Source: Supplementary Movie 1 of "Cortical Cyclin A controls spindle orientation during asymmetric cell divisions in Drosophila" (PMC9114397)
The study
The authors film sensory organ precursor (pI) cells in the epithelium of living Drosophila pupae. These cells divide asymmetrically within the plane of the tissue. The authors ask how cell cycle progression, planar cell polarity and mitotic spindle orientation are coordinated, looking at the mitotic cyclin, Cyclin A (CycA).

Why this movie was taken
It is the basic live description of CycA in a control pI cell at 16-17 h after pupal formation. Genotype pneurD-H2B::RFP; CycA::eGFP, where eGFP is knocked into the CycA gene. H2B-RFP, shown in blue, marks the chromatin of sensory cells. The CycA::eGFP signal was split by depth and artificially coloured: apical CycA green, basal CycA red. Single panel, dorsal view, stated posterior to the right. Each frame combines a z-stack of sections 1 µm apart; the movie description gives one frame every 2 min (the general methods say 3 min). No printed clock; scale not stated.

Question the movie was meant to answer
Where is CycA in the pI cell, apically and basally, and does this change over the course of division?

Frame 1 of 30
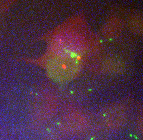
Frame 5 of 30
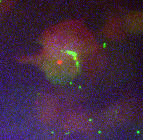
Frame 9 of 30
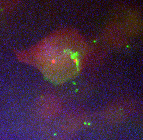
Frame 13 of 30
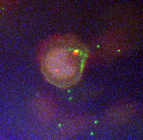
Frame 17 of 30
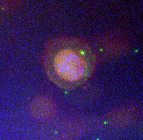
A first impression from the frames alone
A mitotic cyclin forms a planar-polarised cortical crescent before nuclear entry. Seen: apical CycA forms a persistent posterior band, reaches its greatest extent around frame 12 and becomes a faint arc by frame 17. The dividing lower-left neighbour shows no comparable crescent. Known: CycA is mainly a cytoplasmic and nuclear Cdk partner, and Frizzled/Dishevelled occupy the posterior apical pI cortex. Inference: a planar polarity complex may hold CycA there, giving it a spatial role (for example recruiting Mud or phosphorylating spindle-orientation proteins) distinct from driving mitotic entry.

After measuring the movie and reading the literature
Cyclin A crescent on one side before division
Before a fly sensory precursor cell divides, the cell-cycle protein Cyclin A gathers as spots and then as a curved band on one side of its upper edge (seen in 4 of 4 precursor cells where it was expected); this is real, and it is the central, tested result of the paper the movie comes from.

The sensory organ precursor (pI cell) of the fly notum must set its spindle along the body axis. Here apical Cyclin A collects on the right/upper apical margin of one such cell before it divides. It starts as a saturated clump 17-23 px long, lengthens to 26-31 px over frames 5-11, is longest at frame 12 (38 px), breaks up over frames 14-16 and leaves a round spot at frame 17. The rim is 2.2 times brighter on this side at frame 11 and even at frame 25. No frames repeat and the late arc is mostly unsaturated. The first reader's timing is right, with two corrections: the early signal is dots more than a crescent, and the crescent overlaps with nuclear accumulation rather than wholly preceding it. The spot that persists is the apical centrosome.

An arc is present in 4 of 4 pI cells where it is expected: this one, two more controls and a dgo mutant. It is absent in 1 of 1 dsh1 cell, whose one detector hit is nuclear signal, and in 1 of 1 epithelial cell. The lower-left neighbour also lacks one but is dim. The movie itself has no polarity, Mud or spindle marker, so it cannot show cause or function.

The source paper supplies those tests. Its abstract states that Frizzled/Dishevelled recruits Cyclin A to the apical-posterior cortex and that Cyclin A recruits Mud. Fig. 1d-f shows this time course; the crescent lasts 22 +/- 7 min in 38 cells. Antibody staining shows it without a tag, and knockdown removes it. Figs 2-3 and Supplementary Figs 2, 4 and 5 show association with Fz and Dsh, loss or near-loss in fz and dsh, and retention in dgo. Figs 4-6 link Cyclin A to spindle tilt and to Mud with Dsh intact. The functional evidence is less even: live Mud samples are small, tethered Cyclin A alone did not significantly turn pI spindles, and Cyclin A and fz/dsh defects differ. A 2025 study confirms the crescent and puts Meru between Dsh, Cyclin A and Mud. I found no Van Gogh or free-eGFP test.

One leftover, in a single cell: the division axis (54-56 deg) lies nearer the upper end of the crescent than its middle. I do not rate it as a finding.

Verdict: the observation is real and its interpretation supported, but it is the headline result of the source paper; nothing is left as new.

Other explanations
1) eGFP or vesicle artefact (about 2%). For: saturated early clumps, moving dots elsewhere. Against: endogenous immunostaining, 95% of 20 cells; same tag lacks an arc in the dsh1 cell.
2) Projection of the cell rim or apical/basal split (about 2%). Against: rim not bright on the other side (2.2-fold); movies without the split show it.
3) Smeared centrosome: explains the spot at frames 17-24, not a 30-38 px arc. In dsh1, two separating round spots remain without an arc.
4) Fz/Dsh upstream with Meru as direct dock: likely a refinement; RxL-mutant Meru lowers the crescent.
5) Crescent is a bystander with no spindle role (about 10%). For: several weak or null angle effects listed above. Against: Mud loss and pIIb tethering.

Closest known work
PMC9114397 (source, opened): same movie, finding and interpretation; nothing is left as new. PMC12084343 (Meru, EMBO J 2025, opened in part): CycA-GFP posterior crescent in late G2, co-localised with Meru (r = 0.71) and lower with RxL-mutant Meru; differs by placing Meru between Dsh, CycA and Mud. PMC2637423 and PMC5493435 (not opened, abstracts only): polarity cues in SOPs without CycA in the abstracts.

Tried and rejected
A first detector (whole-cell median plus 6 MAD) failed after frame 12 when the bright nucleus raised the spread; replaced. The epithelial control first returned a constant 19 px object, the drawn arrow; masked. The dsh1 hit at frame 11 was inspected and is nuclear. Nuclear ratios before frame 11 dropped. Crescent-end capture not pursued: one cell.

